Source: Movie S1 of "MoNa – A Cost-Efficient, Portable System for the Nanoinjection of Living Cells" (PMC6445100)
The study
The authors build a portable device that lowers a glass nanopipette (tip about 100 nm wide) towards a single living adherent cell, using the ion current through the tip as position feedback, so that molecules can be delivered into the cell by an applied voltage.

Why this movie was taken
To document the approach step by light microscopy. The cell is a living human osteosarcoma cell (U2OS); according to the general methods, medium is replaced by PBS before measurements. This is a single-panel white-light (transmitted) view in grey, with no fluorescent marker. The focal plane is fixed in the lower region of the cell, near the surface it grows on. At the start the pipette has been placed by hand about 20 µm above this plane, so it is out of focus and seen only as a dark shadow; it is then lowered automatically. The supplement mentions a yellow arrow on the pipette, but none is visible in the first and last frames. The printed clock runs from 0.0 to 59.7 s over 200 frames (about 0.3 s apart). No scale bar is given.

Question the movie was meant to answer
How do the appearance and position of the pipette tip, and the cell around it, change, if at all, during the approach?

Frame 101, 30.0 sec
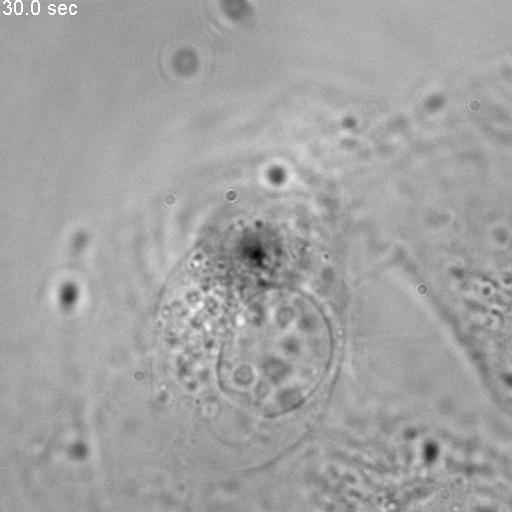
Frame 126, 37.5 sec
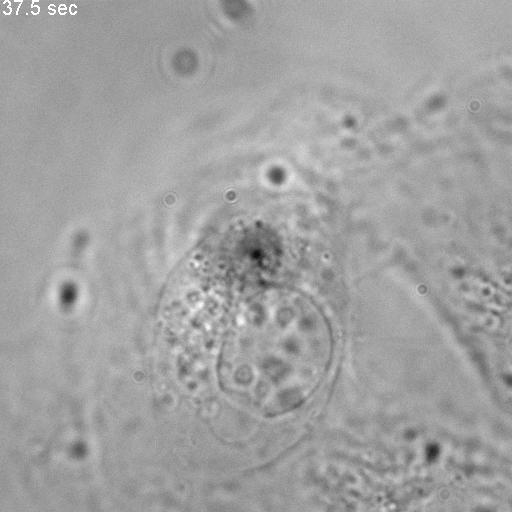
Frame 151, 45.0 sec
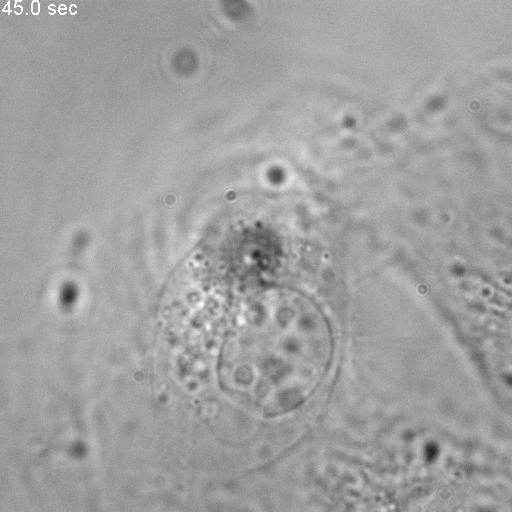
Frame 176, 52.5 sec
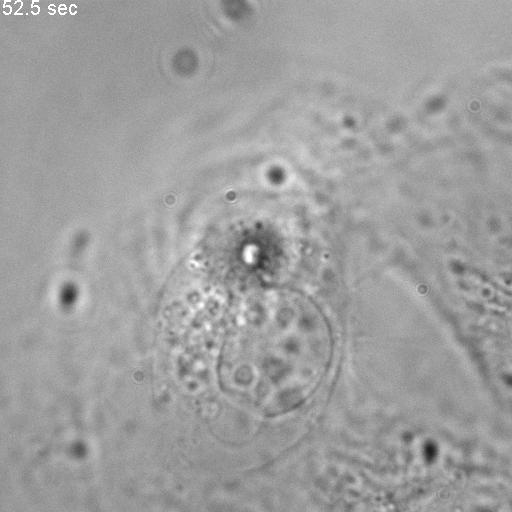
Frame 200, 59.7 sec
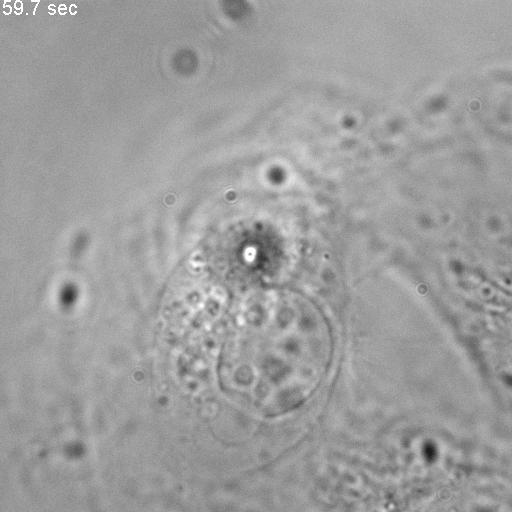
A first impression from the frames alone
Granules near the tip shift together toward the nucleus and stop when the tip pattern stops. Seen: from about 49 s, granules on both sides of the tip move the same way by roughly one to two hundredths of the nucleus's width. They level off as the bright ring stabilises. The nuclear outline and the bodies inside the nucleus stay in place. Inference: the tip may load the cortex and shear the cytoplasm before any obvious dent appears, or the tapered glass may tilt the light. A shared direction argues against simple radial lensing but does not exclude tilt. If the descent was steady from about 20 µm over about 57 s (an assumption), the shift began roughly 3 µm above the final height. A tip travelling that far inside the cell would then have moved its neighbours sideways very little, as expected for clean piercing or mainly vertical compression.

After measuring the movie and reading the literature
Granules near a landing nanopipette shift together slightly
In one movie of one cell, structures near the tip of a descending glass nanopipette shift in a mostly shared direction by about one per cent of the nucleus's width in the last ten or so seconds, which is more likely than not the cell being pushed but could be light bent by the glass.

First, what could not be tested: no descent without a cell, no lamp-off fluorescence, no current or height record for this movie, and no second approach movie. The cause of the shift is therefore untested.

When a nanopipette is lowered onto a cell, does the cell yield? The paper follows contact by ion current and says this movie shows insertion into the cytoplasm, but reports nothing about displaced contents.

A late shift is there, in this one cell. Between frames 145-154 and 190-199, five of five separate trackable features within 65 px of the tip move in the direction from tip to nucleus, three of them by more than 0.3 px; at 65-90 px it is five of five, three above 0.3 px. Only one of the near features lies on the far side of the tip, so the reader's 'both sides' rests on one clear dot (+1.2 to 1.6 px) and overlapping patches around it. The shift falls from 1.34 px beside the tip to 0.04 px far away, against at most 0.18 px in three earlier windows. Two well-tracked glass rings stay within 0.06 px.

The description needs narrowing. Four of ten fitted traces start at 45-47 s and flatten at 55-56 s, near when the tip pattern stops; the others start at 36-41 s, mostly without flattening. One granule moves sideways, another diagonally. The nucleus is not simply still: its top edge moves 0.58 px, but its six bodies range from +0.78 to -0.39 px. I therefore withdraw any claim of nuclear compression.

A push by the tip and shaft is my leading account, at about 50%. The late field is better described by a shared decaying vector (47%) than by a radial one (2-4%), and on an assumed even descent the timing lies near the height where the paper's curve for another cell type first drops.

Bending of light by the glass stands at about 30%. Features converge weakly on the tip before plausible contact; a ring that looks like glass dust, 60 px from the tip, shifts 0.23 px; a defocused bead shifts the other way; the bright spot itself changes quickly at 48-51 s; and no fixed object lies closer to the tip. Vertical compression in oblique light is possible; my tests were inconclusive.

Clean piercing cannot be inferred. Indentation before needle penetration and displacement falling with distance after a local poke are known. What is left is a small, single-cell case of in-plane movement under a nanopipette.

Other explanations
1. Light bent or tilted by the tapered glass, about 30% as main cause. For: condenser removed in the pictured MoNa set-ups; ring (231,196), which looks like glass dust, shifts +0.23 px late and had shifted a similar amount the other way earlier; in frames 91-145 features converge weakly on the tip (far +0.31, near -0.20 px), as under a lens; bead (276,175), out of focus, shifts the other way in y (-0.19). No fixed object lies within 50 px of the tip, where the effect would be strongest. Against: these shifts are about a third of the late one; the late field is not radial; the halo centroid drifts smoothly with no break at 45-50 s. However, the bright tip spot itself does move and grow quickly at 48-51 s, so the optics are not unchanged at onset.
2. Vertical compression seen through oblique light, about 12%. Shape change after alignment rises near the tip but already in frames 91-145 (0.055, then 0.059; earlier 0.024-0.026); dust-ring asymmetry gave no consistent tilt. Inconclusive.
3. Spontaneous organelle motion or slow cell drift, about 8% for the whole pattern; likely for granules that set off at about 40 s.
4. Tracking bias from the brightness gradient: rejected as main cause (null at most 0.24 px). Smooth low-pass model only; it does not reproduce bending of light or fine tip fringes.
5. Whole-field stage drift: rejected by two well-tracked rings (+0.06, -0.06 px); four weaker references scatter by -0.21 to +0.45 px without a common direction.

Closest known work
Nearest opened: PMC13008352 (passages). HeLa cells indented about 2 um by AFM; beads on the surface move vertically, less with distance. Same: local poke, displacement falling with distance. Different: AFM tip, fast, vertical, surface beads. Left as new: in-plane movement of organelles under a roughly 100-nm pipette, in one cell, with the optical cause not excluded.
PMC8032717 (passages): AFM needles indent HeLa cells about 1 um (200 nm flat) or 1.8 um (400 nm) before penetration. Same: indentation precedes piercing. Different: force curves, interior not imaged.
PMC5264641 (passages): same group and method, 92% survival; no displacement in the passages seen.
PMC11116494 (passages): SICM nanoinjection; micropipettes deform cells; no displacement map in the passages seen.
PMC9494721 (passages): robotic nanopipette, mentions avoiding deformation of soft cells; no displacement in the passages seen.
PMC12560078 (not opened, abstract opening only): nanoneedle inside the cell to probe nuclear elasticity.
Searches gave no direct match; open-licence papers only.

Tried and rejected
First tracking run gave no output, rerun with cropping; one script failed on a syntax error. My first draft said the upper nuclear bodies move with the granules: two do (+0.78, +0.65), a third at similar depth moves the other way (-0.39), so the claim of nuclear compression is withdrawn. The first draft's confidence in both sides moving rested on overlapping patches; separate features leave one on the far side. Radial lens field rejected for the late phase only. Brightness gradient and stage drift rejected as main causes. Dust-ring asymmetry and shape change: inconclusive. Patch (305,247) jumped about 1.1 px between frames 146 and 158 and (206,262) lost correlation; both dropped.

